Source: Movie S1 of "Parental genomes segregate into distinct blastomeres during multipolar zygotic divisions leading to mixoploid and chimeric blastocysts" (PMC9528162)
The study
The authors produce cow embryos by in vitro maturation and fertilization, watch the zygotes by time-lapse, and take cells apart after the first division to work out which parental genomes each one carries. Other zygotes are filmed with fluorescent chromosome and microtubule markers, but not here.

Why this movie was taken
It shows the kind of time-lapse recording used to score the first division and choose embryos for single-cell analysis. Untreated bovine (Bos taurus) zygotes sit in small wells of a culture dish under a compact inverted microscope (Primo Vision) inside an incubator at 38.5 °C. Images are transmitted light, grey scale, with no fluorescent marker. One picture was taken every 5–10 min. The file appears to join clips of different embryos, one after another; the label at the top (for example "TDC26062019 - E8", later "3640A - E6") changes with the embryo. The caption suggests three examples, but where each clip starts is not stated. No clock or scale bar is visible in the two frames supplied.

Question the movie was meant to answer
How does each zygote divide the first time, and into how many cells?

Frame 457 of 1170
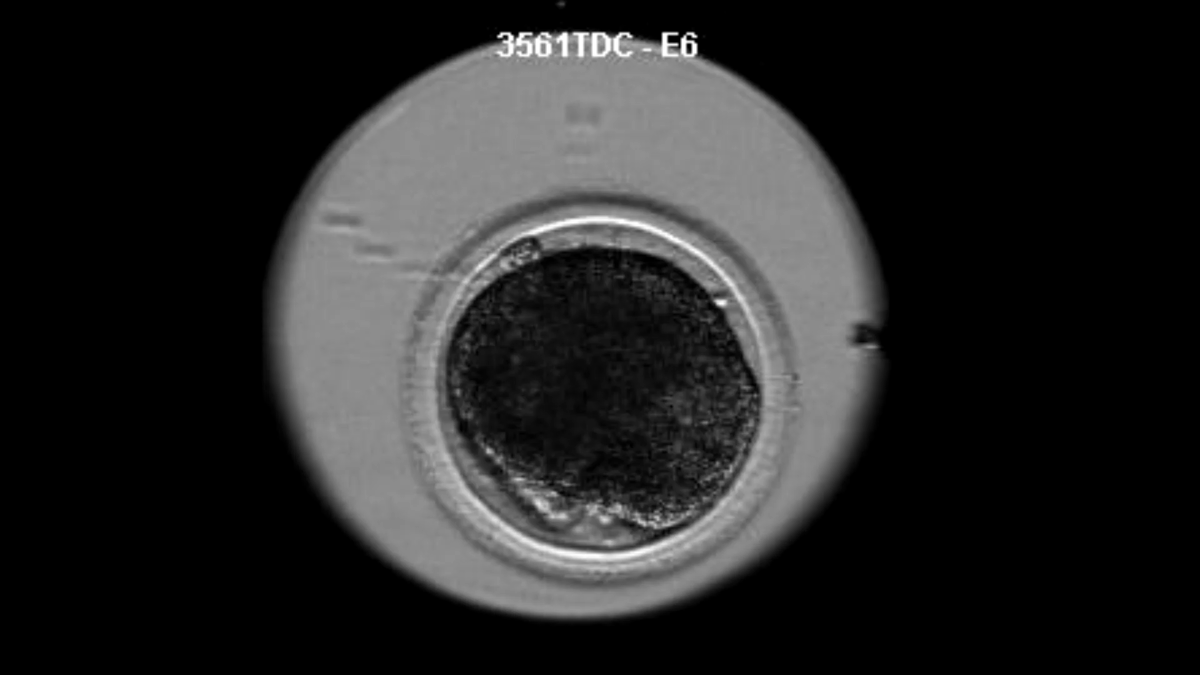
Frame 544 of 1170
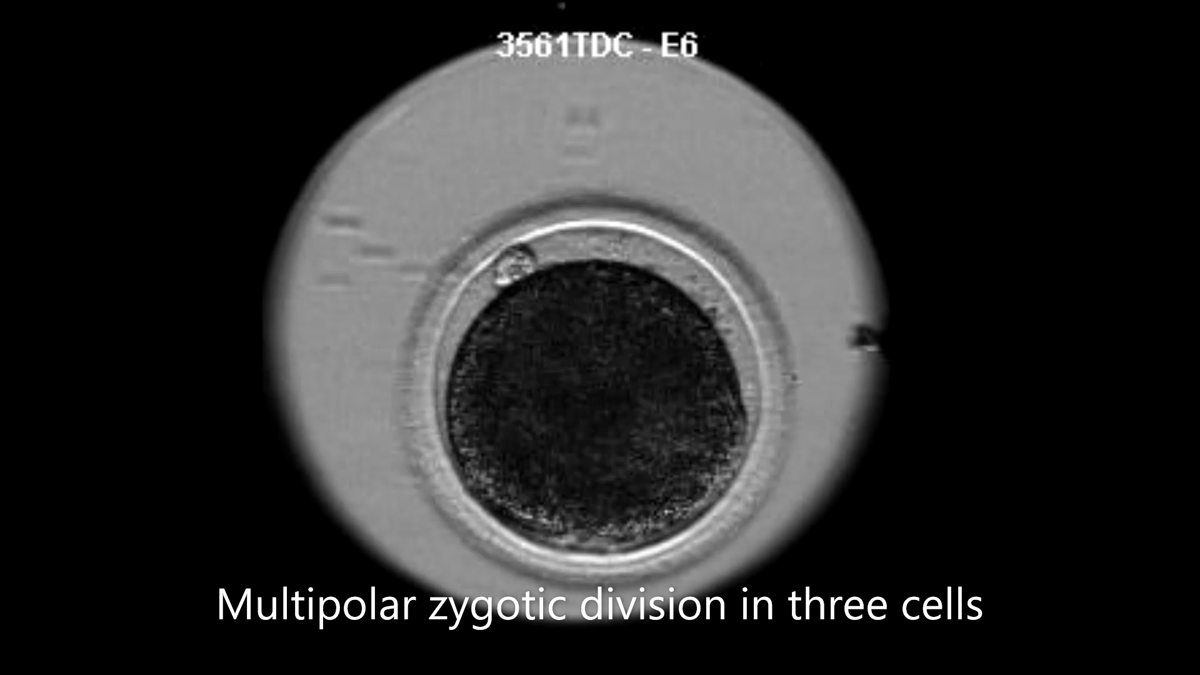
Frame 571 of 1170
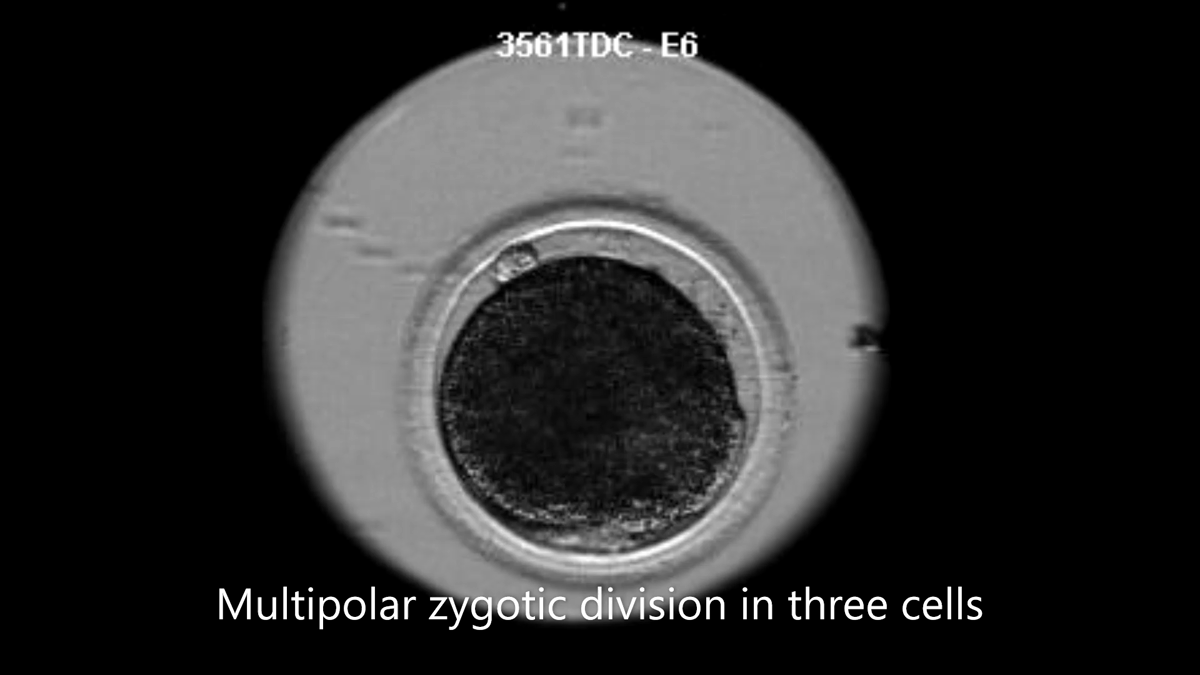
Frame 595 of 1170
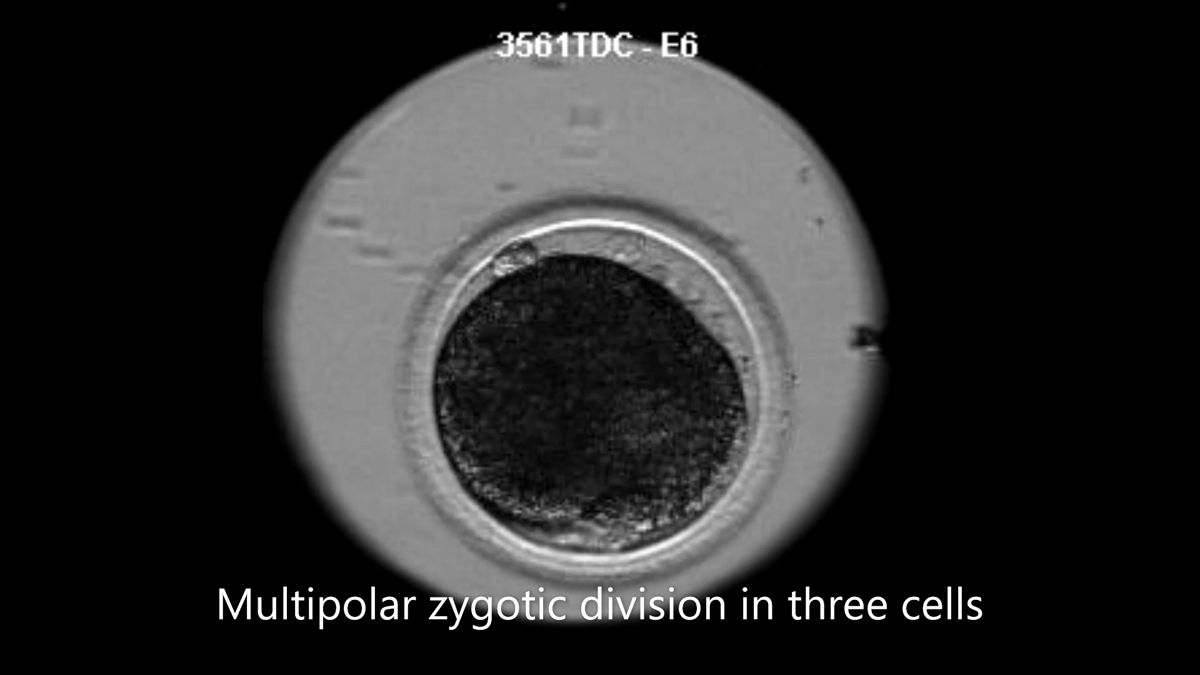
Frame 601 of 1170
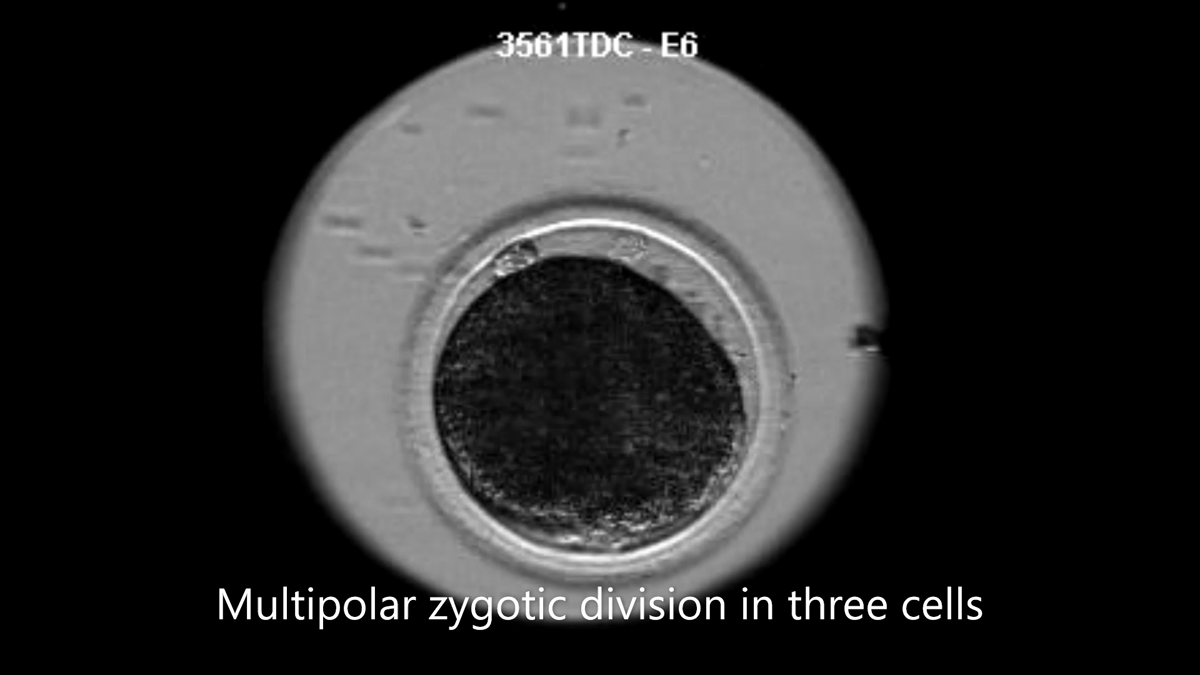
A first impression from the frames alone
Whole-cell deformation happens twice, and a pale cytoplasmic cap appears with the flattened flank each time. Seen: at 457-460 the zygote has a flat flank, a corner near the zona and a pale organelle-poor zone on the side away from the polar body. Both largely resolve by 491-521. From about 571 to 601 the flank flattens again, the corner sharpens and a pale zone returns in much the same place, clearest at 583-595. Both then disappear before cleavage. The notes treated shape and cytoplasm mostly separately, but their repeated pairing suggests one process. Inference: a polarised actomyosin contraction could draw in one flank and push or sieve lipid-rich cytoplasm, leaving a clear cap elsewhere, perhaps as a slow surface contraction linked to the cell cycle. The cell slowly rocking in and out of one view is the main alternative. Two episodes in one embryo do not establish a rhythm.

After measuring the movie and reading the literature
Cow egg changes shape twice before dividing
In one fertilised cow egg, filmed before it split into three, one side flattened and the opposite side turned pale on two occasions, a shape change much like those already described in mouse eggs, though disturbance of the dish could have set it off.

What could not be tested comes first: the cause. There is no actin or myosin marker, no 3D image and no record of when the incubator was disturbed. The evidence is one zygote of three, with two episodes, the first cut off at the start.

What is seen is solid. Measured against a fitted zona, the upper-right outline of the zygote that later splits into three is almost straight at frames 461-467, relaxes, turns slightly concave near 591 and rounds again by 609. A pale zone at the bottom follows: 0.75 of background, then 0.41, 0.67 and 0.38-0.41. The correlation is -0.77, stronger than any circular shift, though two slow events carry little weight. Focus and lighting do not explain it.

Several measurements go against the first reader, or me. The flat place differs by about 20 degrees; the gap beside it is narrowest in one episode and widest in the other; the corner does not sharpen the second time. In the one episode with an onset, the pale zone reaches half-maximum about eight exposures earlier, yet the best correlation lag is 0-2 exposures, so I no longer claim a clear lead. The pale zone is as bright as open perivitelline space, although a dark line suggests membrane at the zona. Sieving of organelles is therefore not shown.

Rotation is disfavoured, not excluded. The polar body and lower-right cortex stay put, but seven of eight texture windows inside the cell drift or lose their match, and tilt out of the plane cannot be seen.

Handling is the main rival, at about 30%. All three clips begin with a decaying change, and brightness steps, one with a small well shift, fall inside episode two. Against it, one earlier step does nothing and the four-cell zygote is disturbed more without a flank episode. That embryo has a fading pale patch alone, so pale and flat need not go together.

The two-cell zygote shows no comparable episode. Three fluorescence movies cannot test it. The source text passages, Figs 2 and 4, Figure S2 page 3 and the review history do not mention it; other Figure S2 pages were not opened.

The nearest opened paper, PMC8713988, already describes rounder-distorted-rounder sequences in interphase mouse zygotes, isolated cycles in 15 of 18, over similar times. This is probably one bovine example of that known kind. Only the species and the pale-and-flat pairing are left as new, in one embryo.

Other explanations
1. Handling or environmental disturbance triggers or modulates it: about 30%. FOR: 3 of 3 clips start with a decaying change; background steps at 545, 569 and 597; at 545 the dark body jumps (cy 10.1 to 6.3), with a small well shift of about 0.65 px; a one-exposure brightness spike at the cell centre near 597; the zona slips about 1.8 px in one exposure at 605. AGAINST: the step at 501 had no effect; pale zone was rising slightly at 537-543 (0.44-0.47); the 4-cell clip has four similar steps and a 65 px shift without a flank episode.
2. A lopsided cell tilting or rotating: about 12%. FOR: one plane; the drifting texture windows above; the polar body, wedged under the zona, need not turn with the cell. AGAINST: polar body within 3-4 px (match 0.98), lower-right cortex within about 6 px, near-vertical rim texture by eye, concave outline. The right-hand zona window drifted up to (-7,12) and the lower one (4,0); directions do not agree on one rotation, and matching along an edge is ambiguous.
3. Focus, lighting or stage artefact: about 3%. Background changes about 5%, the pale signal about 60%. Zona radius rises about 0.3 px in episode 2. In episode 1 the well edge also moves about 2 px; the zona fit removes this.
4. Shape change of mitotic entry or a pseudofurrow: disfavoured for timing, as episode 2 ends about 25 exposures (about 2-4 h) before cleavage; not tested, stage unseen.

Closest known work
Nearest, opened: PMC8713988, Dynamic shapes of the zygote and two-cell mouse and human. SAME: repeated rounder-distorted-rounder sequences inside a zona that keeps its shape; isolated interphase cycles in 15 of 18 CD1 mouse zygotes; diameter changes of 2.7-14.8 um; tens of minutes to hours; sporadic in human zygotes with abnormal pronuclei. Area changes depended on actin and calcium, but in mouse and around mitotic entry, not in this cow zygote. LEFT AS NEW: cow, and a pale area paired with the flattened flank, neither seen in the passages read; 1 embryo, 2 episodes.
PMC10036495 (opened at passages): bovine time-lapse, multipolar division and membrane ruffling as aberrant first-cleavage events; no slow pre-cleavage deformation in those passages.
Not opened, search summaries only: PMC8982894, periodic cortical waves mostly after second cleavage in mouse; PMC8620661, cytoplasmic halo in human fertilisation, possibly related; PMC6264906, starfish surface contraction waves.
PMC3265380 (Ajduk et al. 2011) could not be opened; known only from the reference list of PMC8713988.

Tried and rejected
Flank brightness as a proxy for flatness: r = 0.23, opposite sign between episodes; replaced by local curvature, so the pairing depends on which flank measure is used. Gap map by maximum gradient locked on to the zona in many sectors. Texture tracking: first run failed on a software argument; the second accumulated large shifts in 7 of 8 cell windows and is not evidence of stillness. Curvature in other clips: maximum range 1.25 (clip 1, 302 deg, at the polar body) and 1.32 (clip 3, 304 deg, probably edge noise), not far below 1.63 in clip 2; minimum curvature stays at 0.52-0.79 and 0.43-0.79, against -0.01 to 0.76; rim brightness range at most 0.20 and 0.21, against 0.40. The controls therefore lean on minimum curvature and rim brightness. A long lead of pale zone over flattening: weakened by the cross-correlation. Earlier wording that rotation was excluded: withdrawn. Handling as the sole trigger of every step: not consistent, but not ruled out.

